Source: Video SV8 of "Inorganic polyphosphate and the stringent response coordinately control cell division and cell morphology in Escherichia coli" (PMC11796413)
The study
The authors delete genes for making two stress-response molecules in E. coli MG1655, polyphosphate (made by Ppk) and (p)ppGpp (made by RelA and SpoT), singly and in combination, and examine the cells by time-lapse and electron microscopy without an imposed stress.

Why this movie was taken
It is one of several time-lapses of the triple mutant ppk relA spoT (strain MJG2405), which can make neither molecule. Cells from early exponential culture are growing on a rich LB agarose pad at 37°C. Green is GFP fused to the division protein FtsZ, which assembles into the Z-ring at division sites; it is expressed from a lac promoter, with 1 mM IPTG in the pad. Grey is the transmitted-light image. Single panel, both channels overlaid. The printed clock, read as h:min, runs from 00:00 to 02:50 in 35 frames, which implies about 5 min per frame. Scale bar 5 µm.

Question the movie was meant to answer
How do cells lacking both molecules grow and divide on rich medium, what shapes do they take, and where is FtsZ-GFP found in them?

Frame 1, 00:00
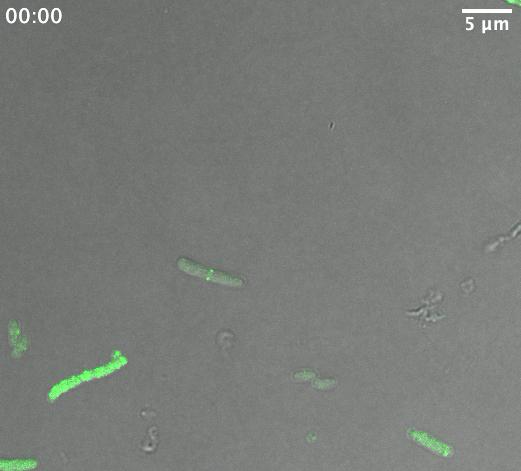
These E. coli rods grow by inserting new wall along their sides and divide when FtsZ polymerises into a ring at midcell and recruits the machinery that builds the septum. The Min system and the nucleoid normally keep that ring away from the poles and off the chromosome. In wild type, (p)ppGpp adjusts transcription, including ribosome synthesis, to nutrient supply, while polyphosphate helps cells withstand stress. The triple mutant makes neither, so the movie asks whether growth and division stay coupled even on rich LB, which supplies amino acids.

At the start the population is already uneven. One cell about 7 µm long has paired FtsZ-GFP spots on opposite sides near midcell, as expected for a Z-ring seen edge-on, so at least this cell can place a division site. Its neighbour, nearly 9 µm long, is so full of FtsZ-GFP that any ring would be masked; a small labelled knob beside one pole could be a minicell, a bulge or an attached fragment. Other cells are shorter, including a dim pair about 2 µm each. Reporter level varies widely, perhaps from unequal induction, and extra FtsZ could itself disturb division. The unlabelled, irregular remnants may be lysed cells. One frame cannot show which cells are growing.

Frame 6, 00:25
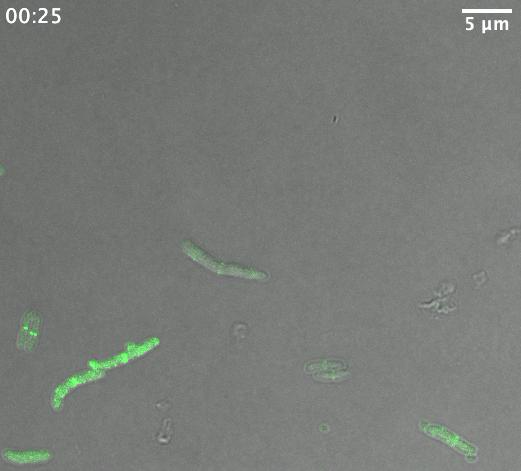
The mutant cells keep elongating and dividing without either molecule. The cell with the midcell Z-ring lengthens from about 7 to 9.5 µm while its ring signal falls to roughly half and the cell bends there. No gap opens and faint FtsZ-GFP stays at the bend, so the septum may be closing late or may have stalled. The cell packed with FtsZ-GFP grew to about 13 µm in total and separated near its middle by 00:25, with the new ends sliding past each other, so it did have a working division site. Its knob stayed put while the pole grew past it, which favours a separate body lying alongside over an attached bulge.

Two neighbouring sister-like cells, each about 4 µm, have now assembled midcell rings, so positioning works there. The cell at the lower right first gathered FtsZ-GFP just inside one pole, then at midcell by 00:20, and now carries a small round body beside that pole, probably a minicell from a polar division. A similar small body caps its other pole. Minicells normally signal Z-rings placed away from midcell; the deletions or the extra FtsZ from the reporter could contribute.

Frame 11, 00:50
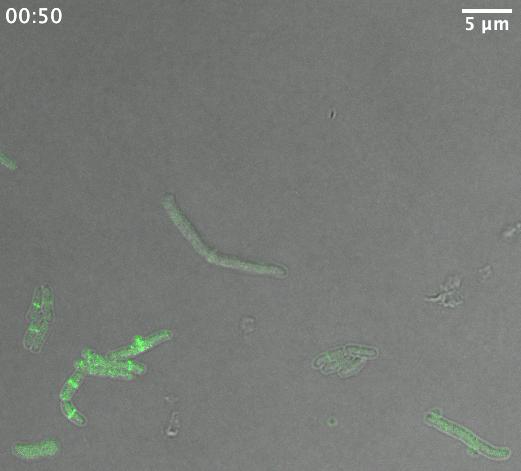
Most of the mutant lineages are now running complete FtsZ cycles, with rings assembling, dispersing and reforming in the daughters. In the neighbouring pair, the midcell rings disperse by 00:35 and new ones form in the next generation by 00:45-00:50, roughly 20 min after the earlier rings. In the strongly labelled lineage, the lower cell carries a ring from 00:30 to 00:40, loses it and bends there, and by 00:50 has a ring on each side of the bend. Its diffuse signal has fallen, probably through dilution or bleaching, so rings now stand out. The dim pair has become about four cells without obvious rings, perhaps because they hold too little reporter.

Two cells behave differently. The long central cell grows from about 9 to 15 µm while staying joined at its kink, where faint FtsZ-GFP lingers to about 00:45. Neither arm shows a ring, so growth is outpacing division and the kink is probably a stalled septum. One of its poles has broadened and become lopsided since 00:45. The lower-right cell also loses its midcell band without separating and reaches about 9 µm. Growth carries its pole about 4 µm past the small round body, and the body at its other pole slips aside at 00:45, so both look like released minicells.

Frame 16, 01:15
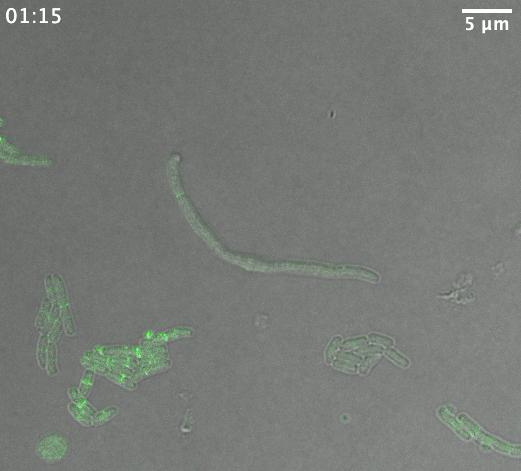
One mutant cell loses its rod shape while its relatives keep dividing. The swollen cell below the strongly labelled cluster rounds from about 4.7 × 2 µm to a body about 3 µm across, mostly between 00:50 and 01:05. Its volume probably changed little, so it seems to have lost the wall support that holds a rod rather than grown. It keeps diffuse FtsZ-GFP without a ring, so it has not visibly lysed. A wall defect is my guess; FtsZ overexpression alone usually disturbs division, not rod shape.

The kinked filament elongates from about 15 to 27 µm, so its biosynthesis remains vigorous. FtsZ-GFP briefly pairs up again at the kink around 01:00 and fades without a cut. A faint band, possibly a Z-ring, appears near one end by 01:10, but nothing separates. The pole beyond that band carries a small side knob, so its cap is no longer a simple hemisphere and may be starting to fork.

The lower-right cell assembles a strong off-centre ring by 01:00, loses it by 01:10, and its daughters then slide apart. The bent, strongly labelled cells also lose their rings and separate. The dim lineage reaches about eight short cells, so unlabelled native FtsZ probably builds its rings.

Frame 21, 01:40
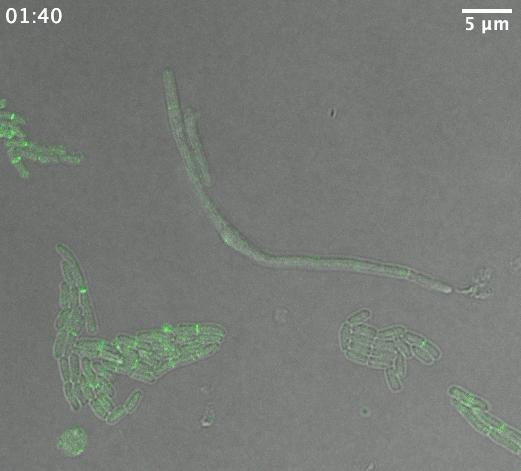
The filament has recovered division, but only near its ends. The faint band seen earlier was a working division site: by 01:25 the terminal 5 µm had separated, and the new pole then grew past it. The daughter is now about 7.5 µm and the parent about 41 µm, so combined length rose about 1.8-fold in 25 min. A second faint band, visible from 01:30, lay about 4 µm from the opposite pole, and by 01:40 a third lies about 4.3 µm behind the parent's newly made pole. In filaments of a uropathogenic E. coli, about three quarters of first divisions also fell away from midcell, mostly toward the poles (PMC9233674). The old kink has swollen and shows FtsZ-GFP spots but has not divided, perhaps a local wall weakness or failed septum.

The daughter's outer pole, once the filament's, is now two-lobed, as if one pole were becoming two.

In the other lineages, Z-rings are abundant from 01:25 to 01:35, then many disperse by 01:40 as cell number rises. One dim-lineage cell now shows a labelled band, so some of these cells do carry enough reporter to mark a ring. The round cell retains FtsZ-GFP but neither enlarges nor forms a ring, suggesting arrested growth.

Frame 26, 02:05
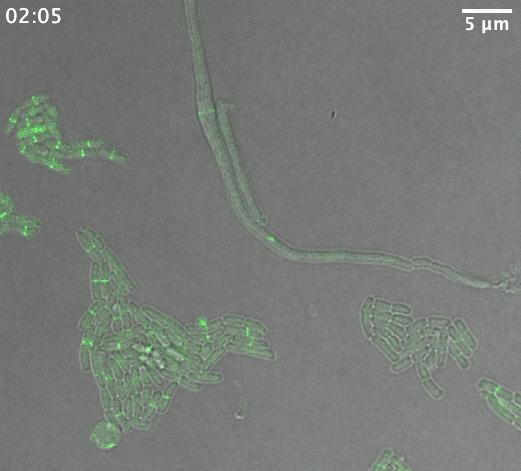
The filament now divides near its remnant-side end and has begun another cut at the other, and FtsZ has also begun gathering in its interior. The band near the remnant-side pole matured into a deep cleft, which at 01:45-01:50 held a small round body, so two septa may have formed close together. The piece beyond it, offset at the joint by 02:05, has probably separated and has grown from about 4.7 to 8.5 µm, buckling as it pushes toward the remnant. At the opposite end, the band seen at 01:40 becomes a constriction by 01:45 before growth carries it out of view.

The earlier daughter reaches about 13 µm without a clear ring. Its outer pole has sprouted a side arm about 1 µm long, a small branch. In other work, branching E. coli lack Min or certain penicillin-binding proteins and probably misplace FtsZ and inert wall (PMC5515816); nothing here reports either cause.

An FtsZ-GFP focus that travels with the elongating filament from 01:45 now lies about midway between the swelling and the cleft, and a clear band crosses the swelling at 02:00-02:05. Neither site has divided.

The short-celled lineages keep cycling, some neighbours holding aligned rings for 10 min. The round cell, now touched by the colony, neither grows nor lyses, and a brighter FtsZ-GFP arc lines one edge.

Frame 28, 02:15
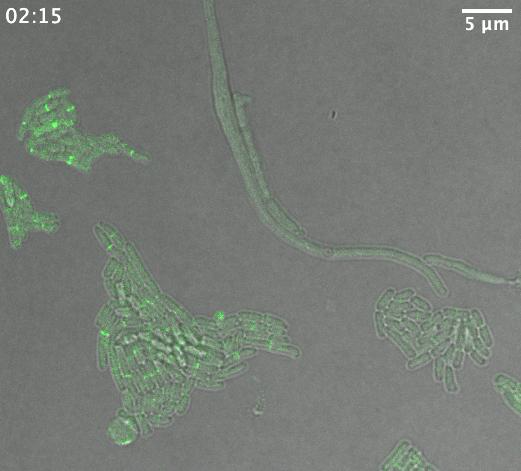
The filament's cut-off fragment begins to divide in its turn. Its side-lying daughter, about 13 µm long at 02:05, shows a faint FtsZ-GFP band by 02:10 about 4.5 µm from its lower end. By 02:15 a distinct 5 µm segment lies beyond that point, and a second notch has appeared about 3.5 µm from its upper, branched end. The cuts still fall near the ends. In uropathogenic E. coli filaments, pinched-off cells likewise divided more asymmetrically at first than in later generations (PMC9233674).

The remnant-side cut is now certain: the filament's new pole slides past the severed piece and extends about 4 µm beyond it. FtsZ inside the filament is less settled. The interior focus fades, and a septum-like notch with a small round body in it appears about 1 µm away, though perhaps not at the same site. The swelling loses its band without dividing, which suggests an unproductive ring.

At the large colony's tip, aligned rings disperse by 02:10 while a neighbour's ring lasts to 02:15. More central cells look bright-edged, probably as crowding forces them out of plane. The round cell is unchanged.

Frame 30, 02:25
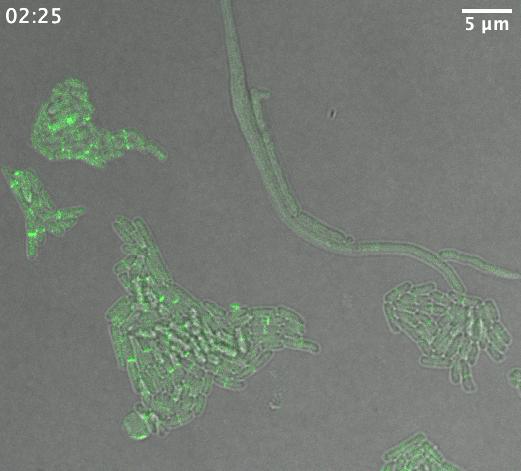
The severed side-daughter keeps elongating on both sides of its lower cut: the lower segment lengthens from about 5 to 6 µm and the rest from about 11 to 13 µm, sliding along the parent as they grow. The parent's notch persists at the same joint with both sides aligned and no FtsZ-GFP band, so constriction may be under way, but separation is unproven. Its free pole has run into the dim colony, which now hides any further advance.

In the short cells FtsZ keeps turning over. The large colony's tip ring fades by 02:20 and the cells there shift side by side, fitting a completed division. At the left edge, scattered spots become one strong band in a protruding cell by 02:25. In the upper colony, several rings vanish while one thick patch persists, perhaps FtsZ-GFP too concentrated to cycle normally.

The round cell holds FtsZ-GFP in an arc along one edge, probably membrane-tethered, without constricting.

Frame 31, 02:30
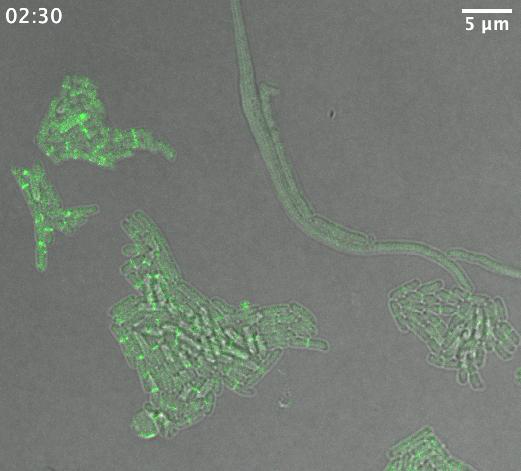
FtsZ-GFP keeps redistributing in the short mutant cells as they push outward. In the protruding cell of the left-edge colony, the strong band breaks into smaller patches as its tip advances about 1 µm. The segment beyond the main patch lengthens only from about 2.3 to 2.7 µm, so growth behind it contributes too. This could be a ring tightening or dispersing, but no gap shows yet. At the far end of that colony, clustered spots resolve into two bars, and a cell at the large colony's tip shows a clear ring.

In the upper colony, the thick patch now outlines most of one cell, brightest at one end. A heavily loaded cell with a polar accumulation fits better than the single oversized patch I described, although sharper focus may help reveal it.

The filament's side-daughter adds about 0.5 µm to each part, still sliding along its parent. The parent's notch persists without a ring, and separation remains unproven. The round cell is essentially unchanged.

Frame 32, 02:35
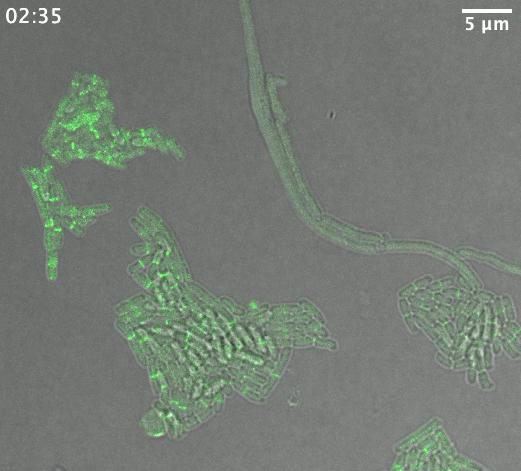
The short mutant cells keep assembling and dismantling FtsZ structures on a scale of minutes. At the large colony's tip, the sharp ring largely disappears within this interval. Late constriction would explain that loss, since FtsZ normally leaves the septum before separation, but no clear gap shows yet. Other cells along that colony's lower-left flank now carry bands, so the cycles are not synchronised.

In the left-edge colony, the protruding cell's tip advances about another 1 µm while its patches merge into a broad zone of FtsZ-GFP. The zone could be a ring loosening or one still condensing; no separation is visible. One of the two bars at the far end is lost and a neighbour gains one.

The upper colony's thick patch loses its cell-like outline and becomes irregular, so my single loaded cell is less certain; focus may contribute.

The filament's side-daughter slides about 0.7 µm further along its parent. Its upper, branched piece now bulges outward at the notch, so the two sides no longer line up and that septum has probably split. The parent's own notch remains aligned and without a ring. The round cell keeps its edge arc, no brighter than at 02:30 and without constriction.

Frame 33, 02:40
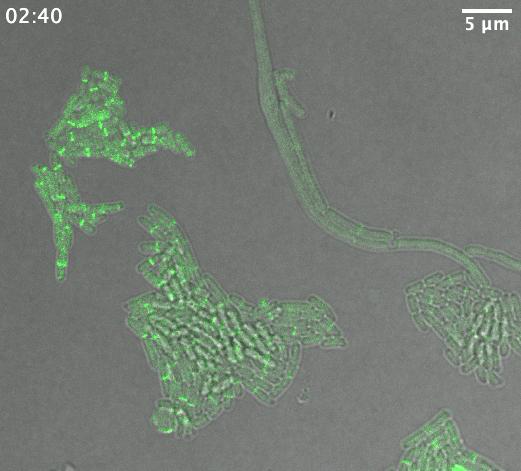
A second fragment is now coming free from the filament's side-daughter. Its upper piece, about 5 µm long and still branched at its outer pole, splays well away at its lower end while the longer piece stays against the parent. The notch first noted near that end at 02:15 therefore became a complete division: once the septum splits, growth pushing from behind can swing the new poles apart. I saw no clear FtsZ-GFP band there beforehand, but a faint or short-lived ring could have been missed. In the lower segment a weak band begins to gather near its middle, and a weak focus lies near the middle of the longer piece. The parent's own notch looks sharper, with a small round body between its two still-aligned sides, perhaps a minicell forming between two close septa.

In the left-edge colony, the protruding cell's broad FtsZ-GFP zone condenses into one compact band about 1.7 µm from its tip; ring assembly or sharper focus could explain this. Its tip advances only about 0.3 µm.

The upper colony again shows discrete bars, including aligned ones in its side arm, and its thick patch regains an elongated outline, consistent with a heavily loaded cell. The round cell shows no clear change.

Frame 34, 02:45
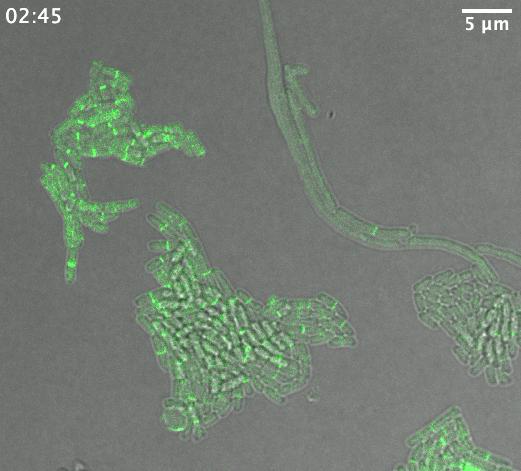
A fragment cut from the filament now places a division site near its own middle. In the side-daughter's lower segment, about 8 µm long, the weak band seen five minutes earlier has sharpened into a strong FtsZ-GFP band roughly 4 µm from each end. It is only about one cell wide, so it probably belongs to the segment rather than the parent pressed against it. Once the segment is short, Min and nucleoid cues probably single out its midpoint again, unlike the near-pole cuts of the long filament. Constriction is not yet visible. In the longer piece, about 13 µm, a weaker focus persists near its middle too. The segment's pole now projects slightly past the parent's notch and has a small round body beside it, probably a minicell. The notch remains aligned and ringless. The splayed, branched upper piece stays apart, confirming its cut.

In the left-edge colony, the protruding cell keeps its compact band while its tip barely advances, so that ring has lasted at least five minutes. The large colony gains a clear ring on its outer flank, and a short protruding cell's ring sharpens. The round cell keeps its edge arc without dividing.

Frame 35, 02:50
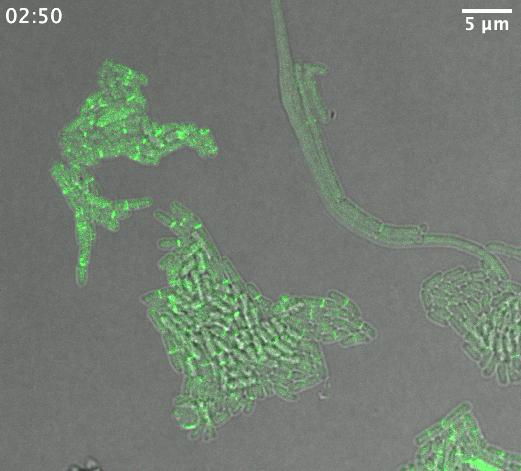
The filament-derived segment appears to be advancing the midcell division whose ring peaked at 02:45. Its FtsZ-GFP band has weakened but not vanished, and a slight septum-like notch now lies there, with about 4.5 µm of cell on each side. FtsZ normally leaves late in constriction, so this order fits septation better than a failed ring, although the halves have not parted. In the longer piece, the focus near its middle has brightened into a compact band, so this fragment too may be choosing a more central site. The parent's notch still has aligned sides, a small round body and no ring. The splayed upper piece remains separate and keeps its side arm, a branched pole that never resolved into a division.

In the left-edge colony, the protruding cell's band shrinks to a weaker spot about 2.4 µm from the tip; it could be constricting or disassembling. A neighbouring side-arm cell gains a band, and two clear bars appear at the large colony's tip. Many bars in the upper colony blur, perhaps partly through focus.

The round cell still does not divide. FtsZ-GFP signal has climbed in the filament and colonies since about 02:15, from more reporter or from stacking and focus. By the end, growth without either molecule remains vigorous, with regular division in most lineages but delayed, mainly near-end division in the filament.

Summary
These E. coli rods elongate by inserting wall and divide where FtsZ assembles a ring that recruits septum-building enzymes. Without polyphosphate or (p)ppGpp, most cells grew vigorously throughout on LB. Most lineages ran repeated FtsZ cycles: rings assembled, dispersed and reformed in daughters roughly 20 min later (00:25-00:50), and single cells became crowded colonies by 02:50.

One lineage uncoupled growth from division. A 7 µm cell with a midcell Z-ring at 00:00 kinked but stayed joined, reaching about 15 µm at 00:50 and 27 µm at 01:15. It then cut off a 5 µm end piece by 01:25, leaving a parent of about 41 µm at 01:40, and released another piece from its opposite end around 02:05-02:10. The first piece's outer pole, lopsided from 00:45, grew a side arm of about 1 µm: a branch. That piece later divided near both ends, and one segment formed a midpoint ring by 02:45, then a notch at 02:50 with FtsZ-GFP fading, probably a septum. Another cell shed small round bodies, probably minicells, from its poles (00:25-00:50). A further cell rounded up by about 01:05 and never divided.

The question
The movie answers this partly. The mutant grows well and mostly makes short, dividing rods (01:15, 02:15, 02:50), but shapes also include a very long, locally swollen filament, a branched pole, minicell-like bodies and a round cell. FtsZ-GFP forms midcell bands in many rods (00:25-00:50, 02:35), diffuse or patchy signal in heavily loaded cells (00:00, 02:50), polar accumulation (00:10-00:15), sparse bands near filament ends (01:15), transient bands in the filament interior (02:05) and an edge arc in the round cell (from about 01:55). The paper's wild-type FtsZ-GFP movie on LB (SV4) shows only short rods with midcell rings in its small field, and another movie of this triple mutant (SV7) shows a branched cell and long filaments, so the odd shapes recur. Frequencies still cannot be judged, and induced FtsZ-GFP may contribute. Crowding and focus obscure late rings.

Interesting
First, the filament's cuts fell near its ends, yet a released 8 µm segment placed FtsZ at midcell. Uropathogenic E. coli filaments also divide mostly toward their ends (PMC9233674), so this may be a general way filaments recover rather than something special to this mutant. Confidence is moderate, from one lineage. Imaging labelled MinD, nucleoids and late division proteins such as FtsN would test why interior sites fail to mature.

Second, one lineage combined a stalled septum, a branched pole and closely spaced septa. Branching in E. coli is known from cells lacking Min or certain penicillin-binding proteins, and probably comes from misplaced FtsZ and inert wall (PMC5515816). A shared fault in placing division and wall synthesis is my guess. Confidence is high for the branch, low for the cause. FtsZ-GFP level did not predict filamentation, since the filament was dim while both bright and very dim lineages divided. An IPTG titration, fluorescent D-amino acids and an SOS reporter would help.

Third, the cell that rounded kept FtsZ-GFP, later as an edge arc, without visible lysis or division for over 90 min. It may have lost MreB-directed wall synthesis. Confidence is high for the shape change, low for the cause. Fluorescent D-amino acids, MreB imaging and a viability dye could test it.

